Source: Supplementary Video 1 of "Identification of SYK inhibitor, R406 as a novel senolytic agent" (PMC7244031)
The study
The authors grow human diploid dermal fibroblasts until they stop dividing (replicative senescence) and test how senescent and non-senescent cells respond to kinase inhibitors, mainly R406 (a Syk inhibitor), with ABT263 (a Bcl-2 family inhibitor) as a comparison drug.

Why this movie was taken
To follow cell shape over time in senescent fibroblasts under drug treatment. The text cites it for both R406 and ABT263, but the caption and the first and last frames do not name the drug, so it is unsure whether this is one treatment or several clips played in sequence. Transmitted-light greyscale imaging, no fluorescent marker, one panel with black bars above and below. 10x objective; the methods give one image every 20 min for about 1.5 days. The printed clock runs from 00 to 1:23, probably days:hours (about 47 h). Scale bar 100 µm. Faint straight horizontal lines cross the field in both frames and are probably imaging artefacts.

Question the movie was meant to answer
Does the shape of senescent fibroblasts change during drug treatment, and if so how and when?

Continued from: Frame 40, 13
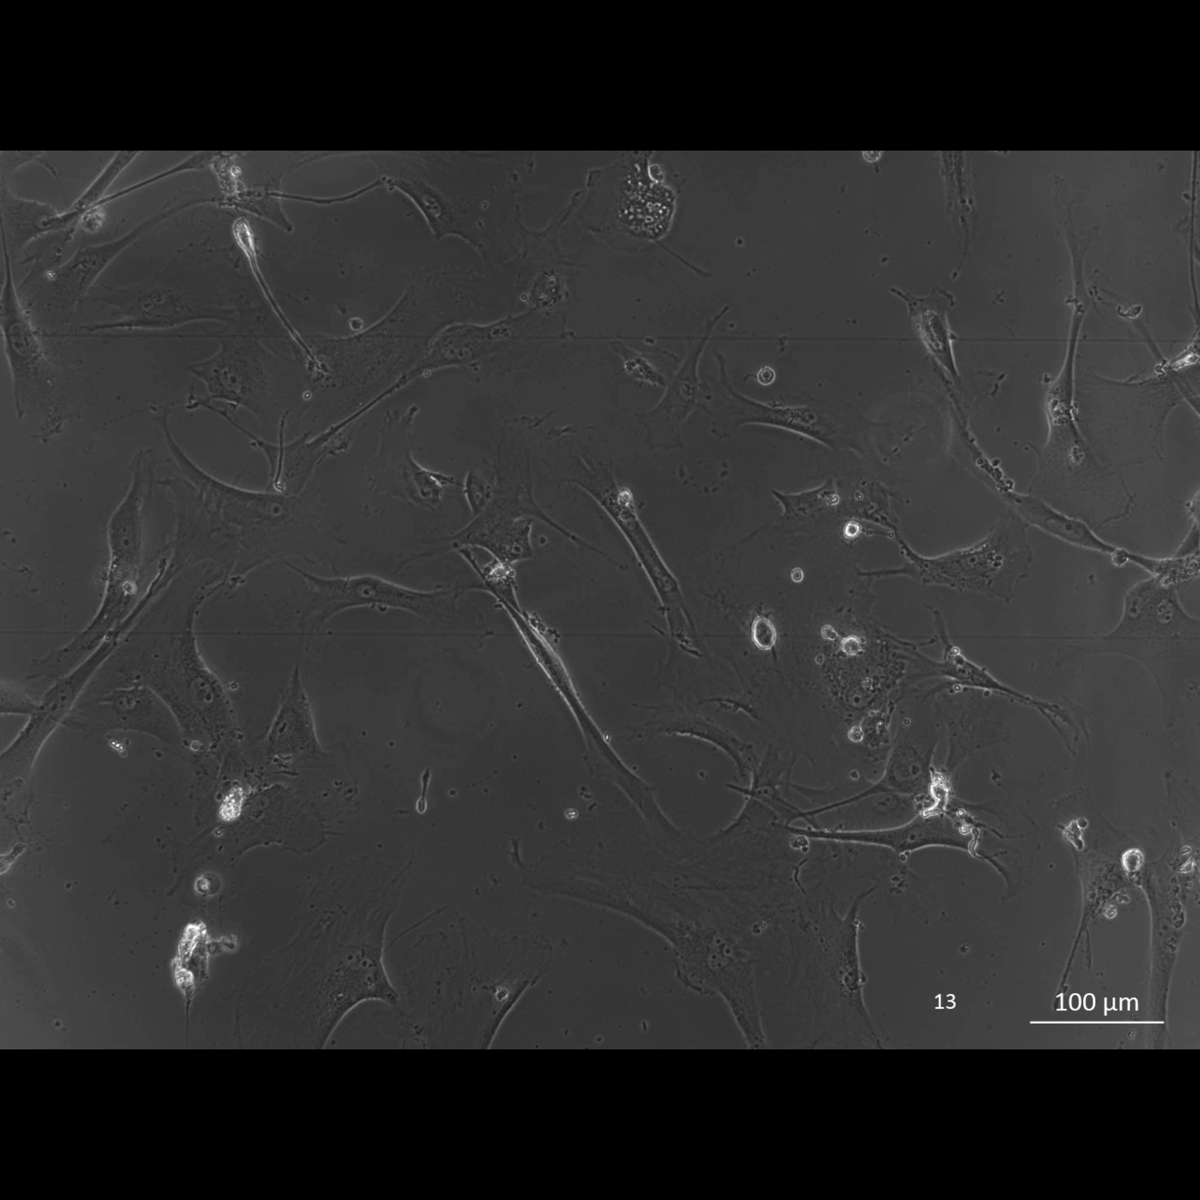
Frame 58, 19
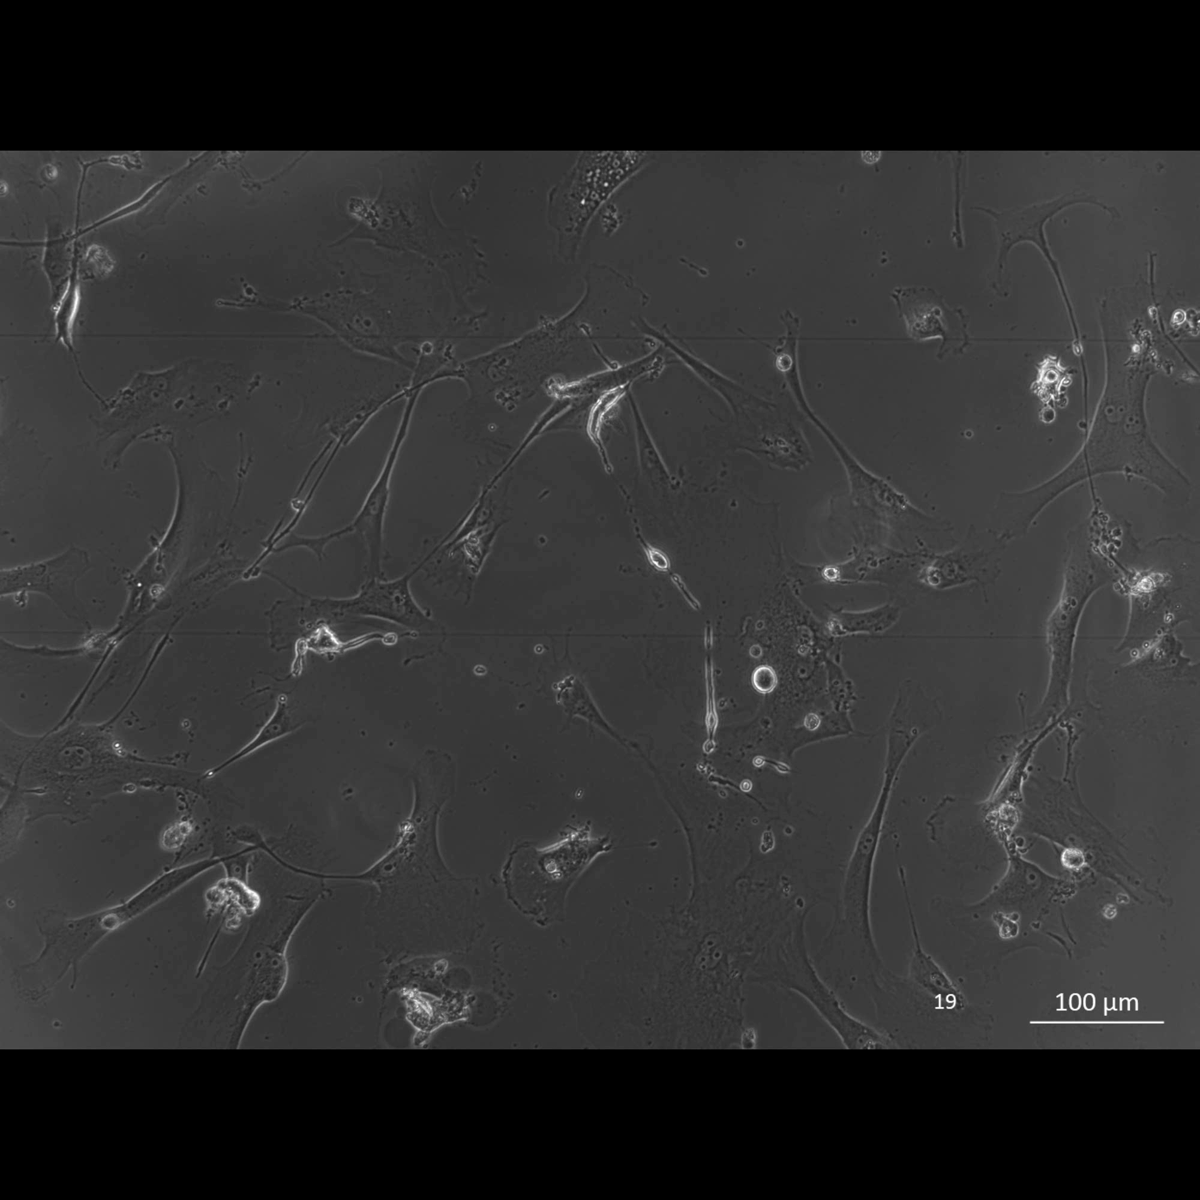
Fibroblasts keep failing abruptly, and a long taut phase is not always needed first. At the bottom edge, a broad flat cell crumples into a bright body within about 20 minutes at 14, leaving long retraction fibres where its margin had been. By 18 round, clear blebs swell from it. Such ballooning accompanies secondary necrosis in other cells (PMC5216131), so its membrane probably fails about four hours after it contracts.

Taut cells fail too. At left, a spindle-shaped cell lengthens its processes until 17, then collapses by 18 into a branched refractile remnant, which has compacted further by 19. The spindle left of the granular cell stretches until 17, turns refractile at 18, and by 19 has split into a bright body and separate tube fragments. Hours of tension thus end in rupture within an hour or two, probably as adhesion and cortical support give way; caspase-driven contraction could look the same.

The original central cable escapes this fate. It gathers its body toward its spread lower end, frees its upper tail around 17 and flattens into a small angular cell, so releasing an anchor can relieve tension. The vesicle-packed cell also spreads again, whereas the oval body beside the granular cell stays round for six hours without blebbing. Near the lower-left remnants, surviving cells migrate and trail long tails. Drug causation remains unproven.

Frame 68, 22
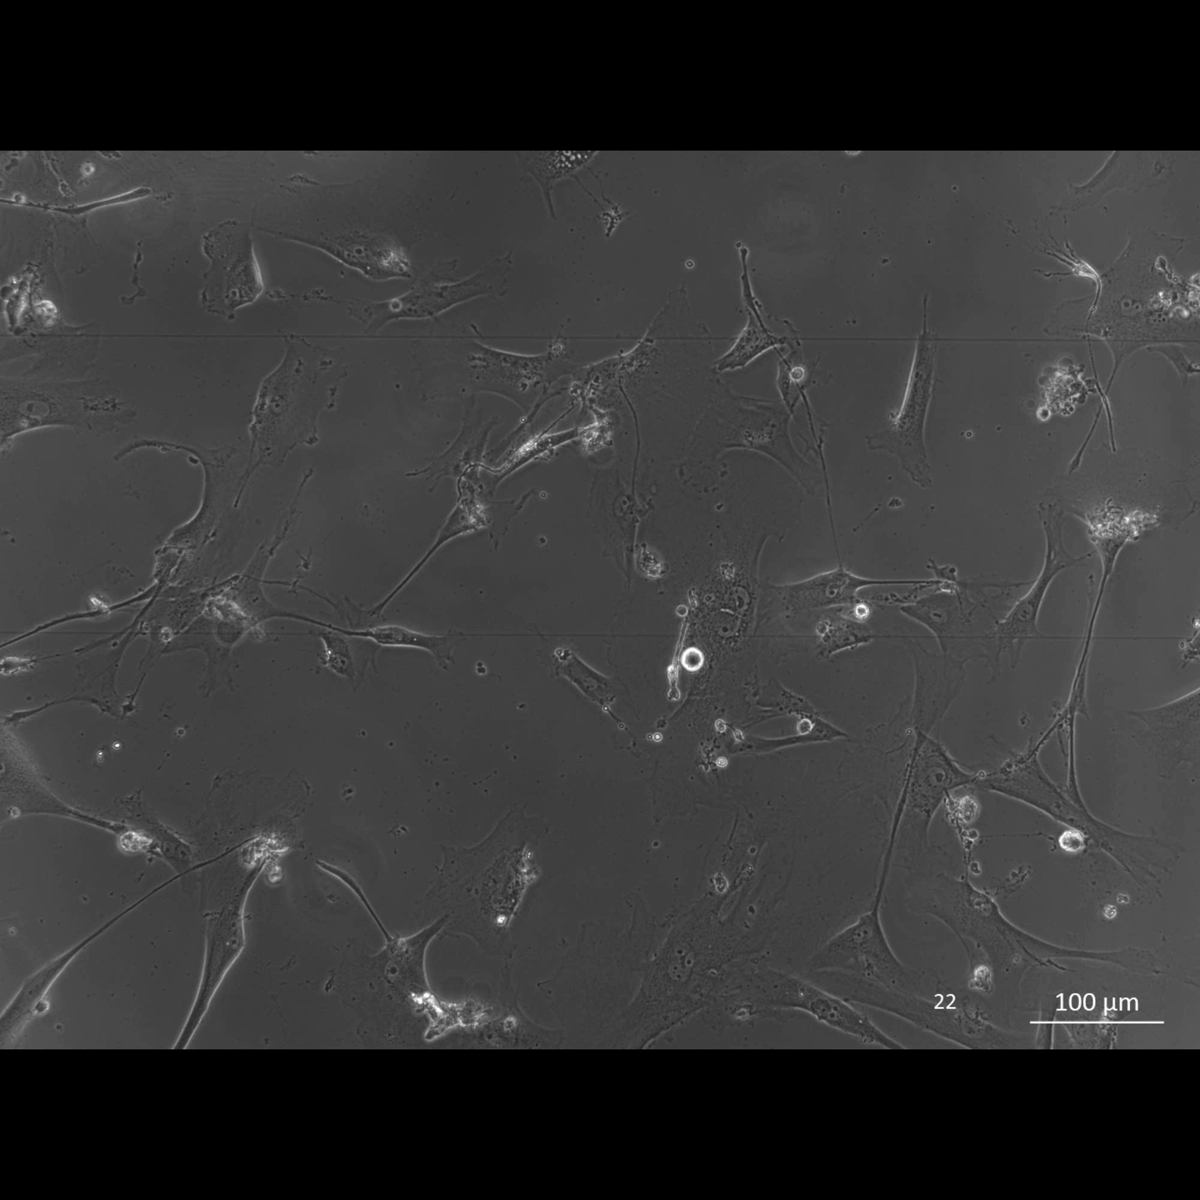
Several dead remnants now appear to enter a later stage, breaking up after hours of holding their shape. The hooked refractile body beside the upper-centre cells, the beaded spindle below it, the left-hand branched remnant and the bright body at upper left keep smooth, bright outlines until about 21, then turn into dull granular clusters by 22. In a dish without phagocytes, apoptotic bodies commonly lose membrane integrity (secondary necrosis), so lysis is a likely cause. Focus alone does not explain it, because the oval body near the granular cell stays bright and unblebbed.

Living fibroblasts move around and probably drag this debris. A small spindle-shaped cell below the left-hand remnant shortens, rounds at 21 and is re-flattening by 22 without dividing, so rounding too can be reversible. At lower left, a long intercellular tether persists past 21 and then lets go at one end, leaving the angular cell attached. Survivors therefore still generate traction and remodel adhesions.

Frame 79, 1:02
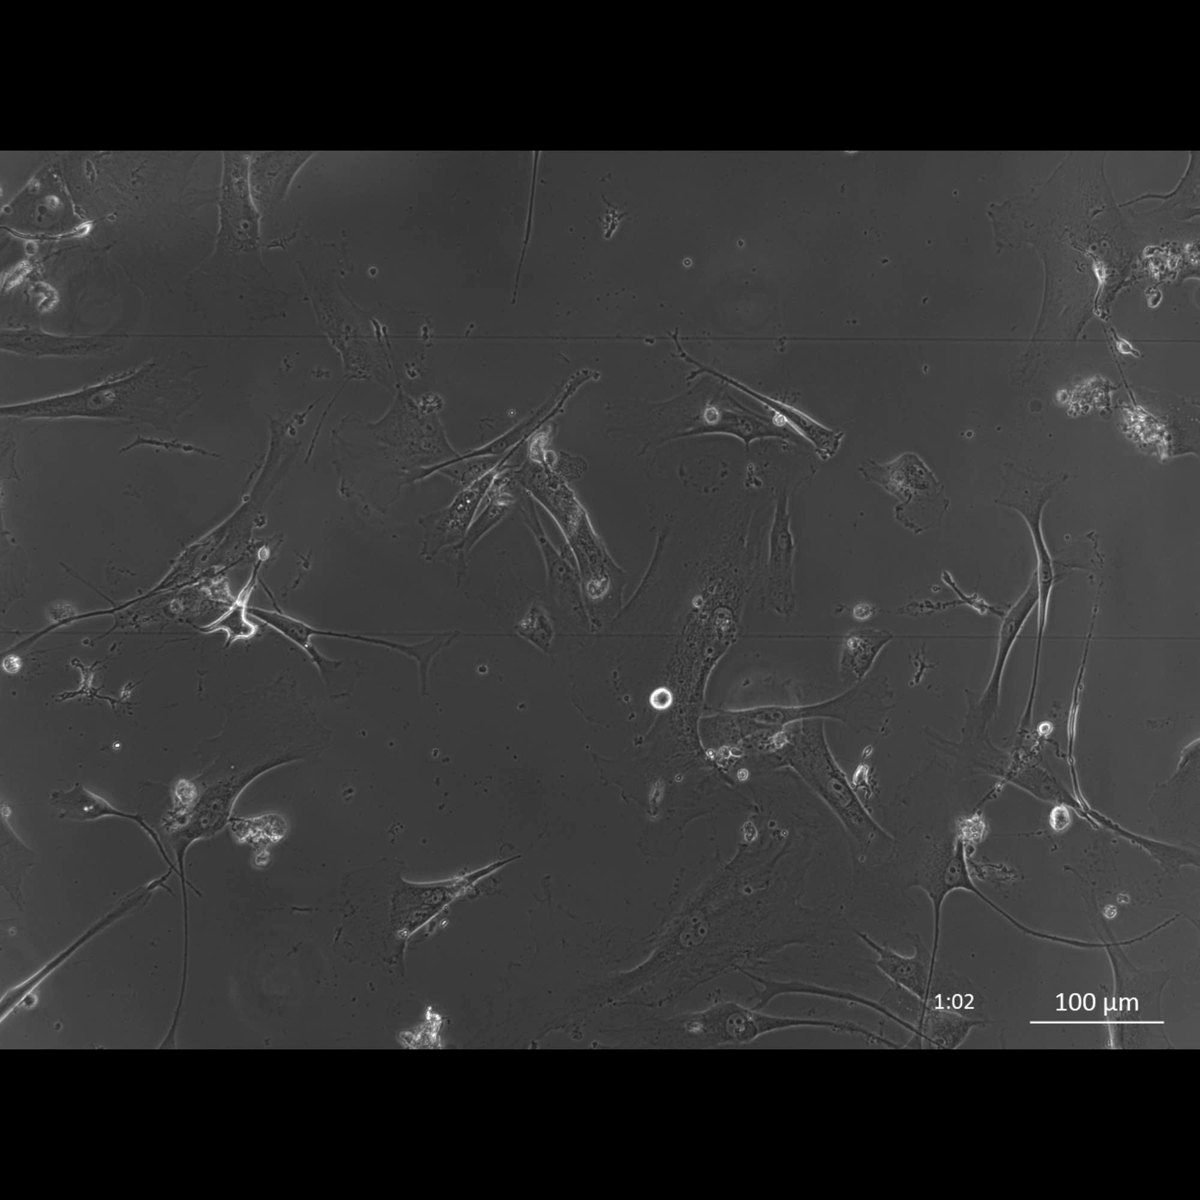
Tail release now leads neighbouring fibroblasts to opposite outcomes, which argues against loss of one anchor as the decisive step. Beside the granular cell, a tethered fibroblast flattens its front and stretches a long tail until 1:00. It then frees the tail and spreads again below, leaving beaded remnants behind, so it probably still couples actin protrusion to new integrin adhesions. Just to its lower right, an angular cell loses its neighbour contact around 23, narrows to a spindle, and by 1:01 has collapsed into a small refractile body and a shed process tip. A flat fibroblast lying against it survives.

The left-hand cluster adds a new bright, branched collapse between 1:01 and 1:02, apoptotic or purely contractile. At upper right, a spindle rapidly opens into a fan with a broad lamella and keeps that form. The long right-hand cable thins and parts from its debris cluster, which shifts away, probably pulled by attached processes. Death remains asynchronous, and I see no division.

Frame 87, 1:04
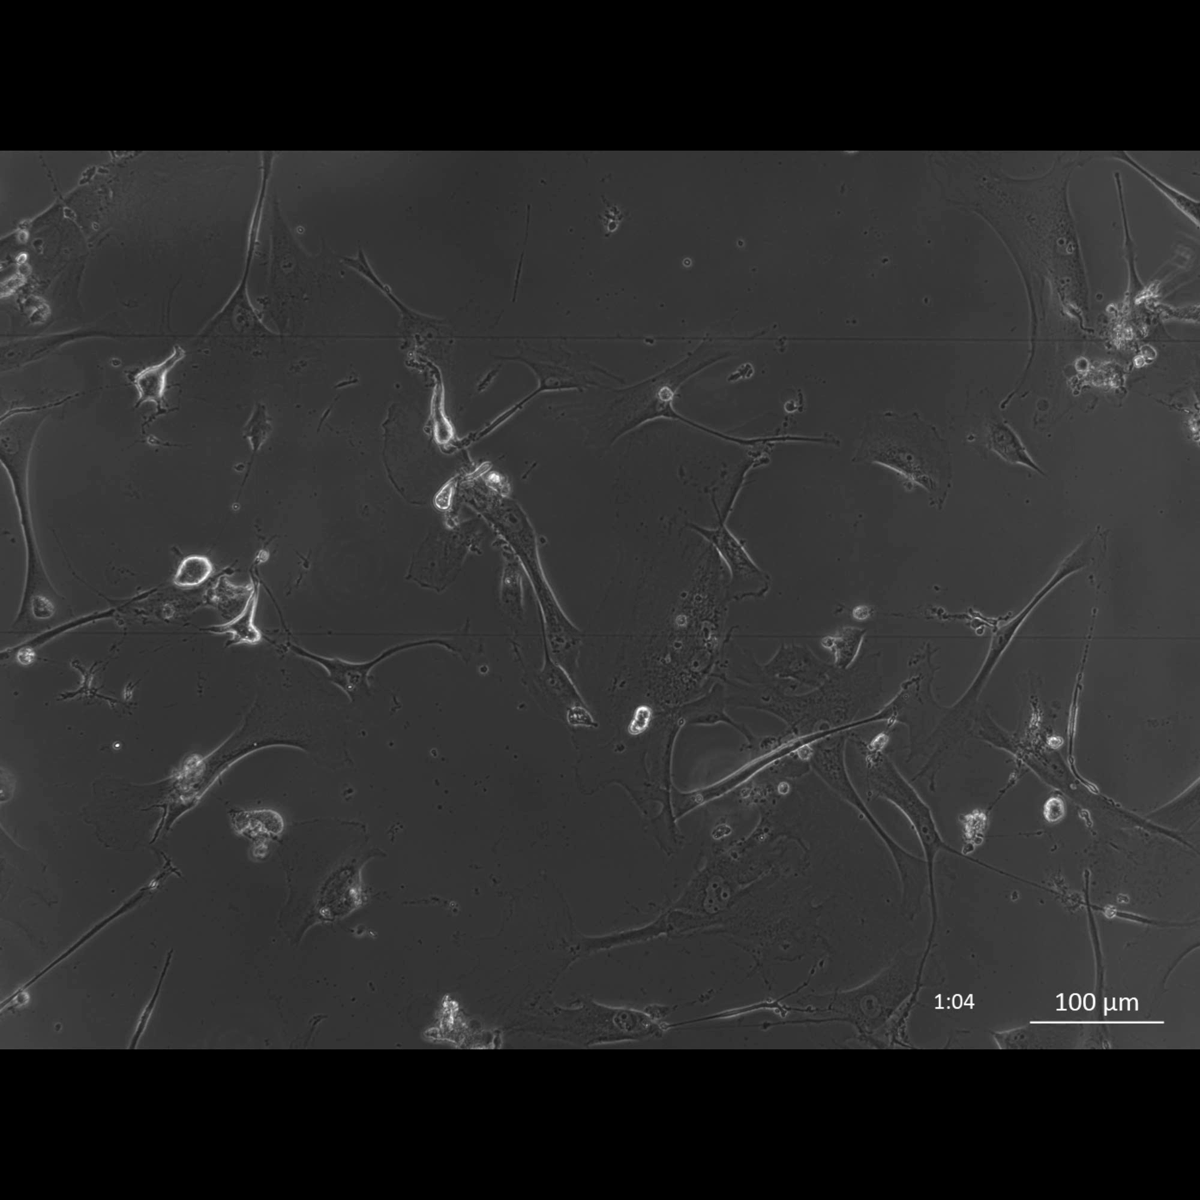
One of the round cells may be attempting to divide, which would make my "detachment or early death" reading of the oval body near the granular cell wrong. It has stayed a smooth sphere for some 14 hours. After 1:03 begins it turns bean-shaped, then pinches into two nearly equal lobes within about 20 minutes. That would suit an actomyosin ring driving late cytokinesis in a cell long stalled in mitosis, though I see no chromosomes. At the start of 1:04, however, one lobe blebs, and the two then draw back together without spreading, unlike the brisk division of the small central cell between 04 and 06. Apoptotic blebbing is at least as likely.

Death-like contraction also picks up. A flat fibroblast upper left of the granular cell narrows into a bright spindle, nearby cells draw into refractile knots, and in the left-hand cluster a large spindle becomes a smooth, bright round body. None fragments yet.

By contrast, the small cell right of the granular cell stays spherical for about 80 minutes and then flattens as a single cell, so rounding alone predicts neither death nor division.

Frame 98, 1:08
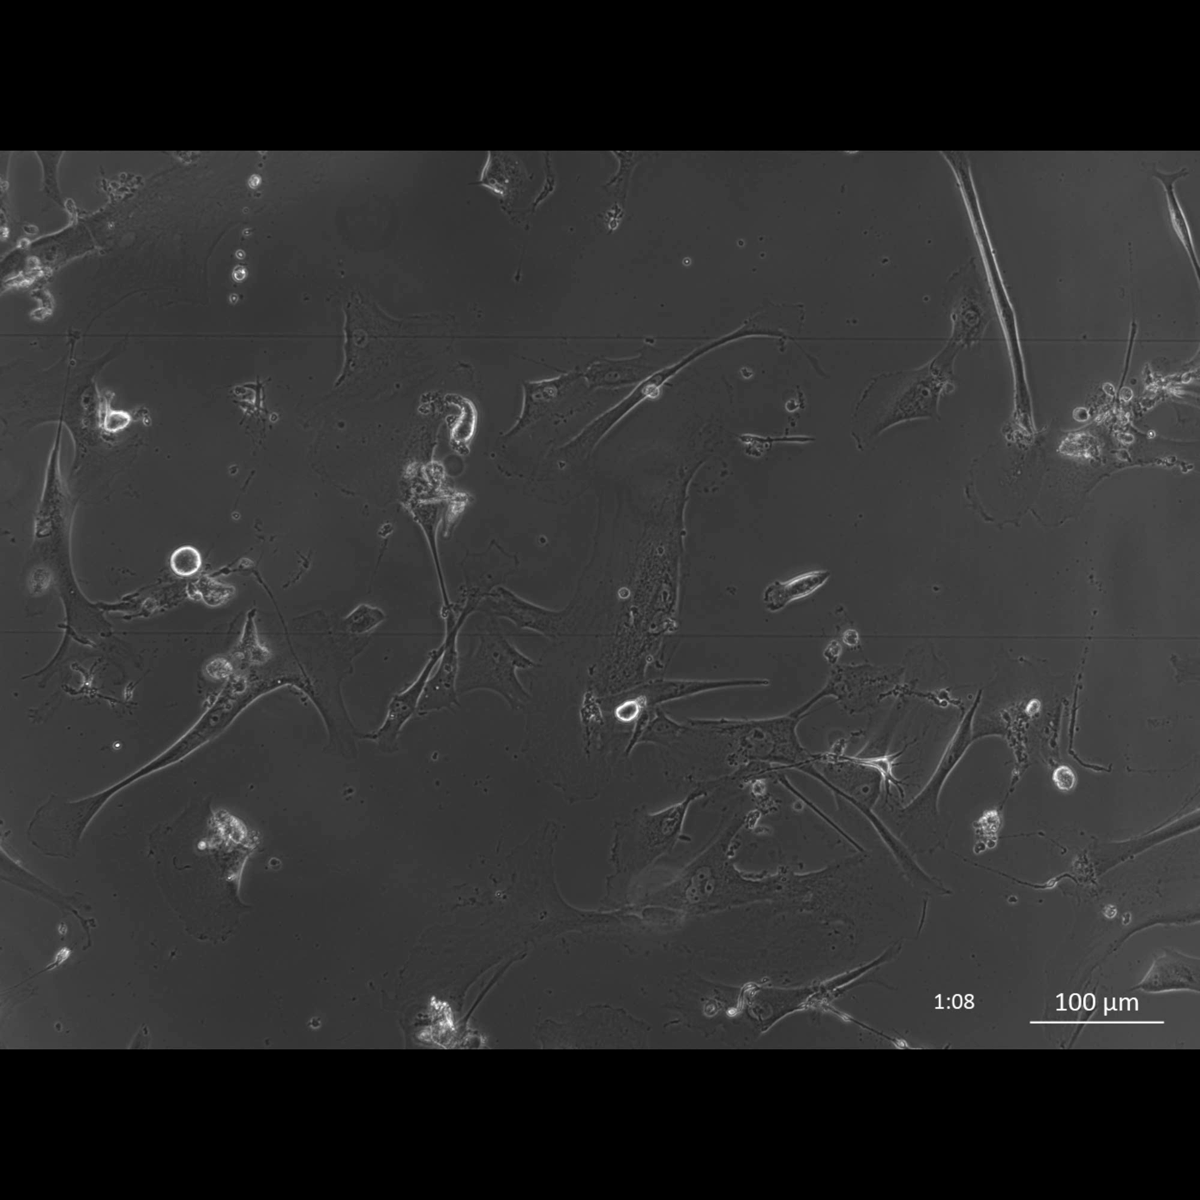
Dying fibroblasts are now losing membrane integrity only hours after contracting. The branched collapse in the left-hand cluster, which formed around 1:01, stays bright until 1:06, then turns dull and granular within about 20 minutes, with clear bubbles swelling from it. That is between four and five hours after it contracted. Knots upper left of the granular cell follow by 1:08. Swelling and lysis, probably secondary necrosis, would explain this, though no viability dye confirms it.

The two-lobed cell rounds back into a single body by 1:05, carries small blebs and never yields spread daughters, so my suggestion of division loses support; failed cytokinesis or shape change in a dying cell fits better. The round body in the left-hand cluster stays a smooth sphere throughout.

Contraction continues: right of centre, a cell draws into a spiky refractile star late in the interval. Survivors still move; the branched cell beside the left-hand cluster frees its tether and joins neighbours to its right. At upper right, a broad flat fibroblast beside the debris, still widely spread at the end of 1:04, narrows into a taut cable by 1:06 and holds there, so even broad lamellae are transient.

